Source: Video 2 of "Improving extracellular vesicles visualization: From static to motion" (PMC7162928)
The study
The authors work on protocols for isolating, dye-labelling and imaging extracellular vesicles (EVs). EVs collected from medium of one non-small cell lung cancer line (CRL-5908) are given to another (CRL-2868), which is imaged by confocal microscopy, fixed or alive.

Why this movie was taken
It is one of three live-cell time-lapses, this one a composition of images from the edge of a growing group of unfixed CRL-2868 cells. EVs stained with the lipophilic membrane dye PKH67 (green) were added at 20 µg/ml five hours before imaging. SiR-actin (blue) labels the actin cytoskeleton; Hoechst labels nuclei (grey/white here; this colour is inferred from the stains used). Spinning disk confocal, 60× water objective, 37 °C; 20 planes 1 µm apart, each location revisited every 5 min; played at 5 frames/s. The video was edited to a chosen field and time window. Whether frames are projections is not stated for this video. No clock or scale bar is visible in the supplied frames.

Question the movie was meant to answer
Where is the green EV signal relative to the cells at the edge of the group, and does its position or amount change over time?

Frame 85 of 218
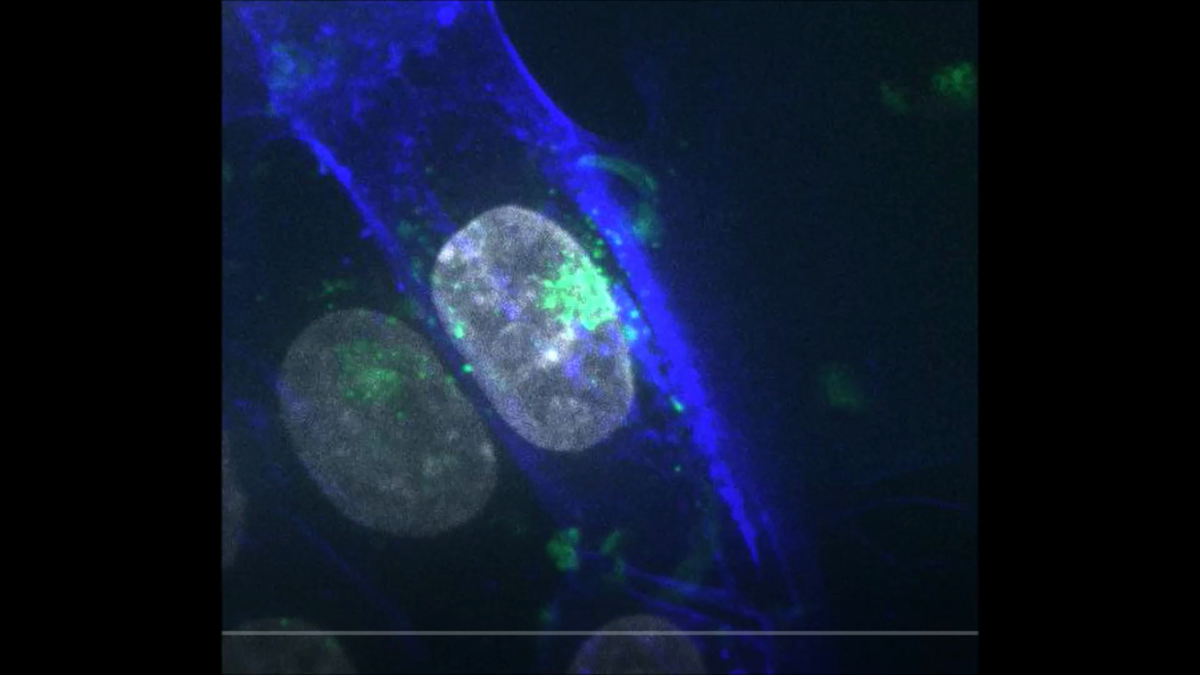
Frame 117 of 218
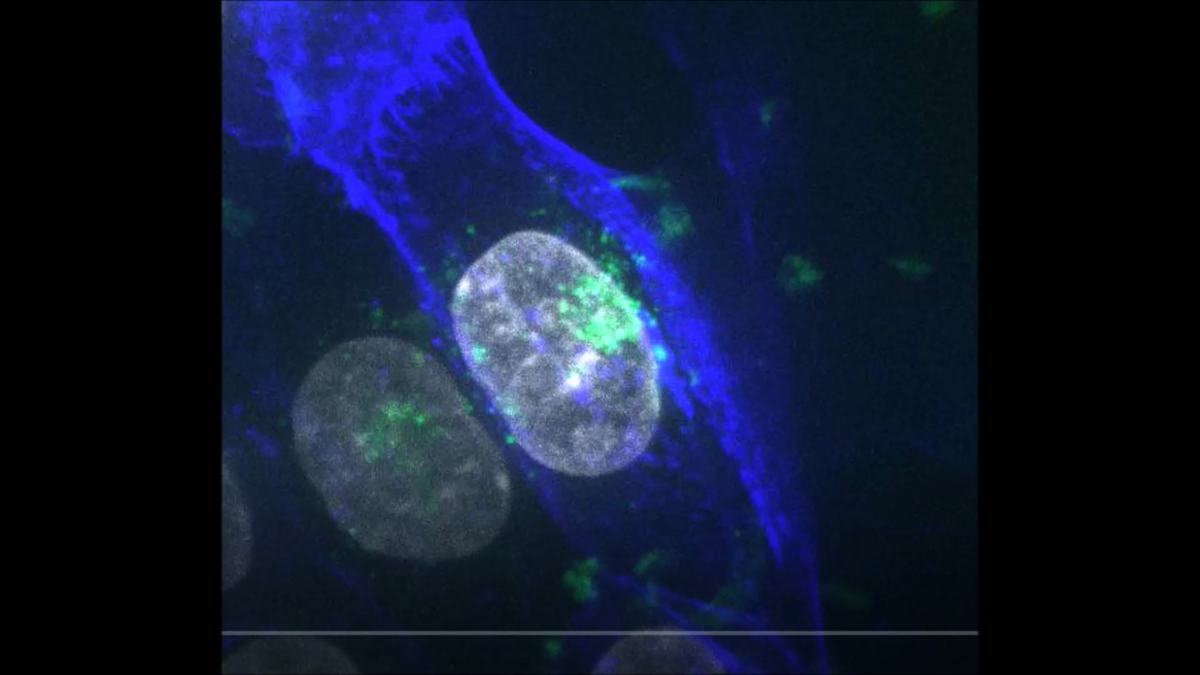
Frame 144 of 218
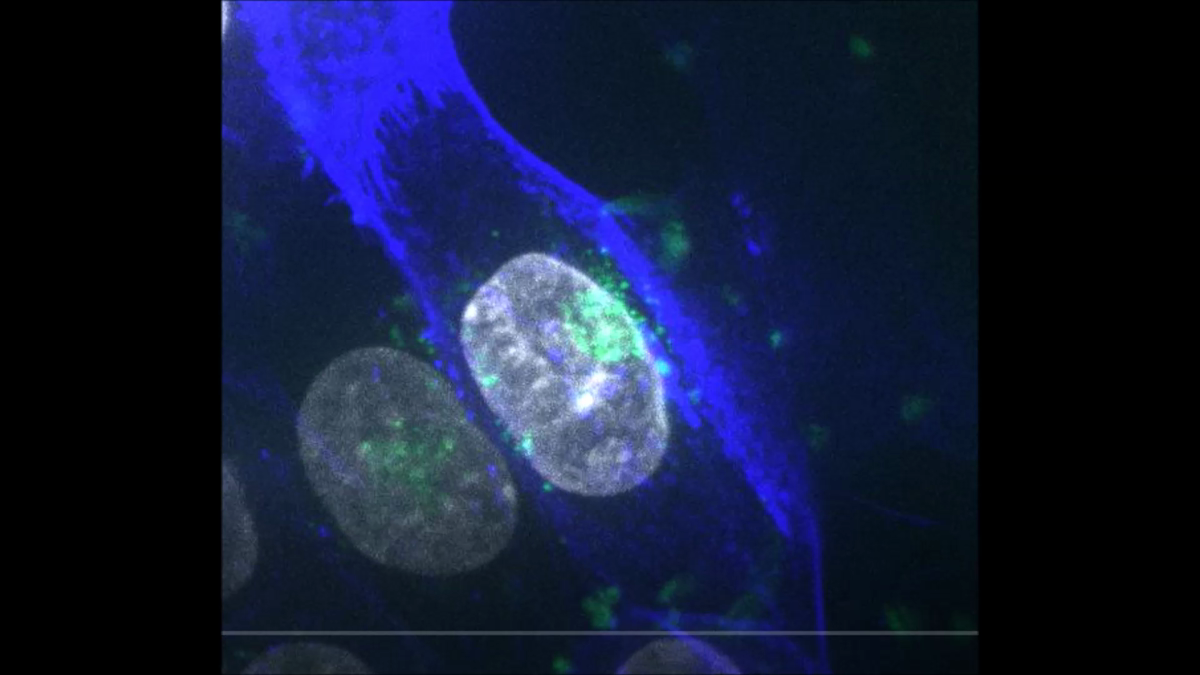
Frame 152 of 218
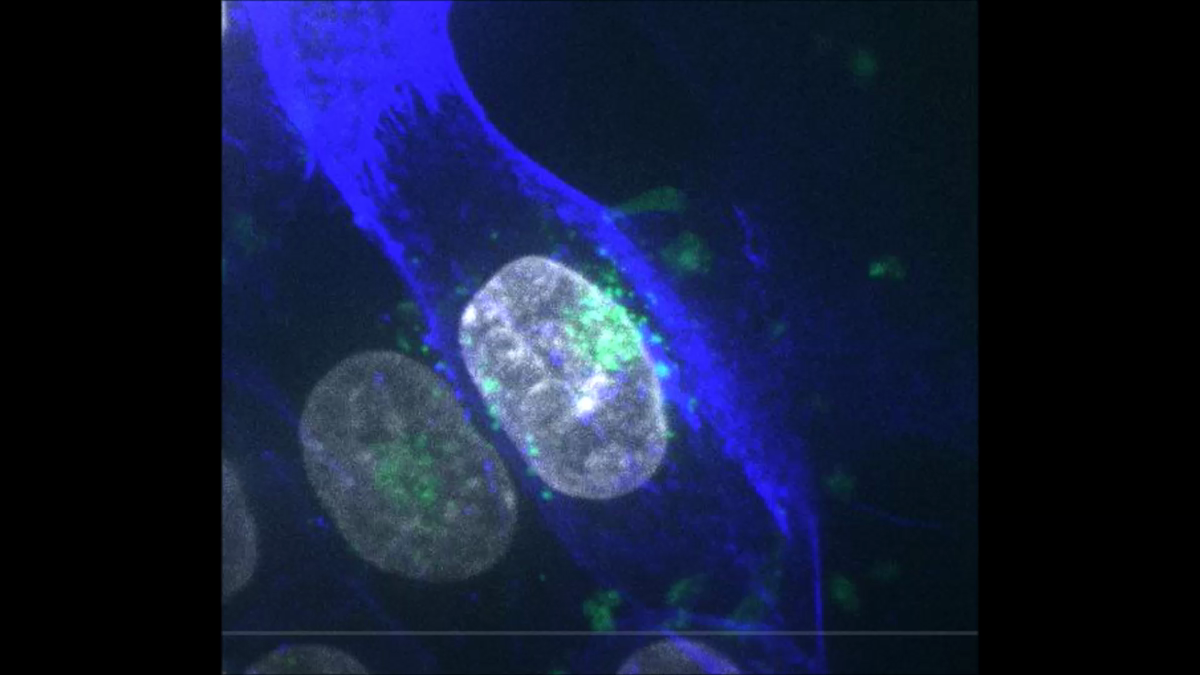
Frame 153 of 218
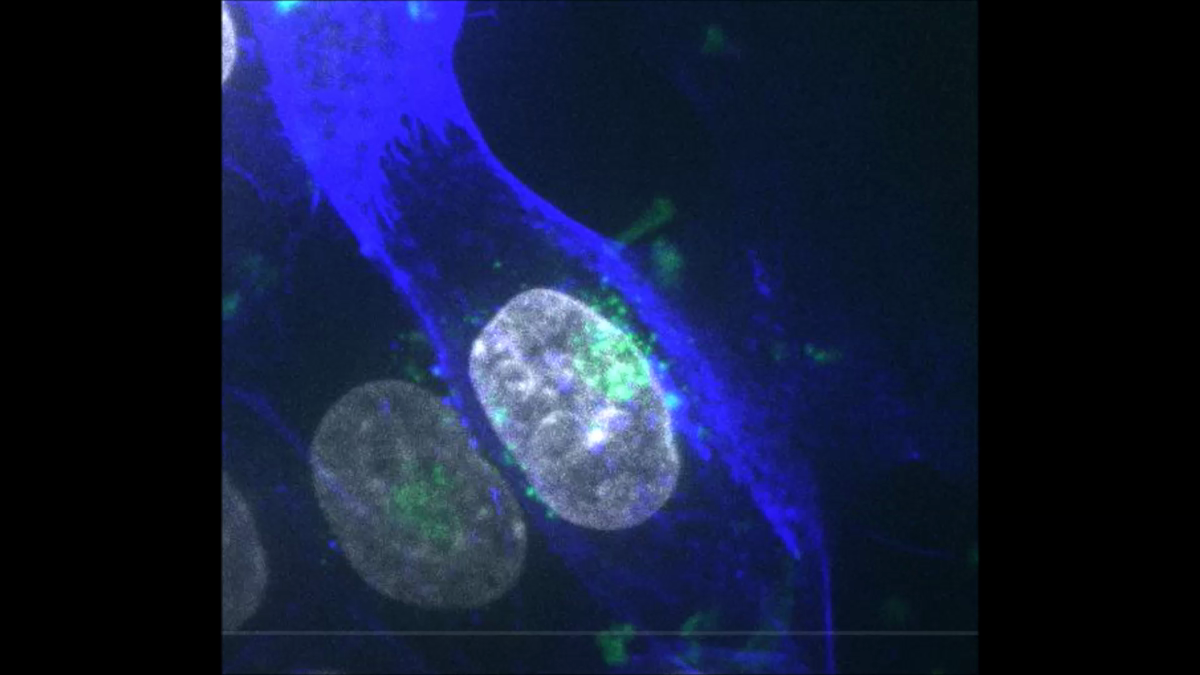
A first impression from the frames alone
The border cable stays smooth only where it faces the open gap and breaks up where the outer actin sheet meets the cell. Frames: around frame 85 SiR-actin forms one smooth cable along the whole margin. From about frames 104-122 the stretch beside and below the nucleus frays into speckled, ragged actin, while the concave stretch facing the gap stays thin, smooth and continuous to the end. The changeover lies close to the lower corner of the gap, where the faint outer sheet joins the border. Established: free concave edges can carry contractile actin cables, and contact or protrusion can dissolve them. Inference: cable stability may be set locally by whether the membrane is free or covered or touched. The notes treat fraying and lamella separately and do not link them in space.

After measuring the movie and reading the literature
Smooth actin rim appears where sheet pulls away
In one lung cancer cell, actin at the border became a sharp, thin rim where a gap opened beside it and stayed broad and rough where a faint actin sheet remained; the sheet was there from the start, so the movie does not show that its arrival breaks the rim.

What the claim most needs cannot be run here: no membrane, myosin, adhesion or cell-identity label and no separate z planes. The evidence is one cell and one gap.

The first reader saw a border that stays smooth beside an open gap and frays where an outer actin sheet meets it, and proposed that cover or contact decides whether the cable survives. The late picture is right; the history is not.

The file holds 37 distinct images with a jump at frame 153. Late in the movie the gap-facing border falls off over 5-6 px, the sheet-facing border mostly over 30 px or more. The changeover lies within about 40 px of the gap's lower corner, but after frame 101 both mainly ride with the cell, and in the nucleus frame their correlation is only 0.26. There is one event, at about frames 68-101.

The sheet does not arrive. Faint actin lies outside the whole margin from the first frame, at a similar level beside the later frayed stretch while that stretch looked compact. What changes first is the gap. Of eight neighbouring positions that became uncovered, six sharpened within 0-2 time points and five also became thin and even; two at the corner did not. The smooth cable beside the nucleus around frame 85 is heavily clipped: clipping mottled images gives comparable smoothness, and this margin was mottled at frames 53-59.

Later the covered ridge does fade, at 15 of 19 positions. This is the best opening for the first reader's idea, and it divides: the sheet had brightened first at nine of 15, but not at six, and three brightened without fading. Twelve of 15 onsets fall at tp26-29, just after the jump, which suits a cell-wide change or skipped time as well as a local trigger. Nuclear focus did not worsen. The cause is untested.

The best reading is one cell with a lamella and a concave side from which the lamella withdrew, leaving a bundled rim. That the sheet belongs to this cell is inferred. Video 3 shows a similar layout; Video 1 has a smooth bundle flanked by faint sheet and a ragged free edge, so 'free means smooth' is not general even here.

The paper's text, five figures and supplement do not discuss it. Actin cables at concave edges, perturbed where lamellipodia persist, are established in epithelia (PMC4510701; also). What is left is a single example in a carcinoma cell.

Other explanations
1. First reader: contact or cover by the sheet dissolves the cable, about 10%. For: at 9 of 15 fading positions the adjacent sheet brightened first, by 2-10 time points. Against: 6 of 15 faded without prior brightening, 3 brightened without fading, fading is nearly synchronous, the stretch was covered throughout, Video 1. The needed mosaic membrane and z test cannot be run.
2. A neighbouring cell's sheet overlaps the border: about 20%, separate question. For: no identity marker; a nucleus could lie out of field. Against: sheet continuous with the cell's tail, no junction line seen.
3. Clipping and possible projection create the early smooth look of the covered stretch: about 85% that they account for much of it. They do not explain the gap-side flank of 5-6 px or the unsaturated late peak loss.
4. Focus, skipped time or acquisition change at tp26: about 30% as a contributor to late fading. For: 12 of 15 onsets at tp26-29 after the jump, autofocus at each time point. Against: nuclear focus metric rose, 1.08 (tp25) to 1.34 (tp27), and two lower positions brightened.
5. Curvature rather than freedom of the edge: cannot be separated; the free stretch is also the concave one.
6. Light or dye effects on actin: no untreated live control, not testable.

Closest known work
Nearest: PMC4510701 (opened, passages). Same: actomyosin cable strongest where a tissue edge curves inward; persistent lamellipodia at protruding regions may perturb cable continuity. Differs: multicellular epithelial gaps, designed shapes, myosin stained.
PMC10482382 (opened, passages): actin cables at concave and adhesions/crawling at convex fronts; includes single-cell simulation.
PMC12527913 (opened, passages): same curvature split, with ER.
PMC3718327 (opened, passages): review of transverse arcs behind a lamella, resembling the covered ridge.
PMC4714978 (abstract only, not opened): arcs fuse into thick bundles.
Left as new: only one live example of a margin sharpening as its sheet withdraws, in one lung carcinoma cell.

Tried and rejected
Threshold gap segmentation unstable; step detection failed at tp21 and tp25. First edge pass gave bad gap tips at tp24-30 and waviness was corrupted by sheet speckles. Lab-frame alignment replaced by nucleus frame. Texture as proof of an early smooth cable rejected after the clipping control. My own idea that thickening of the lamella explains the ridge loss was narrowed: 6 of 15 positions go against it. tp16 is a bland frame and given no weight. A check stopped with an error and was rerun as a check.

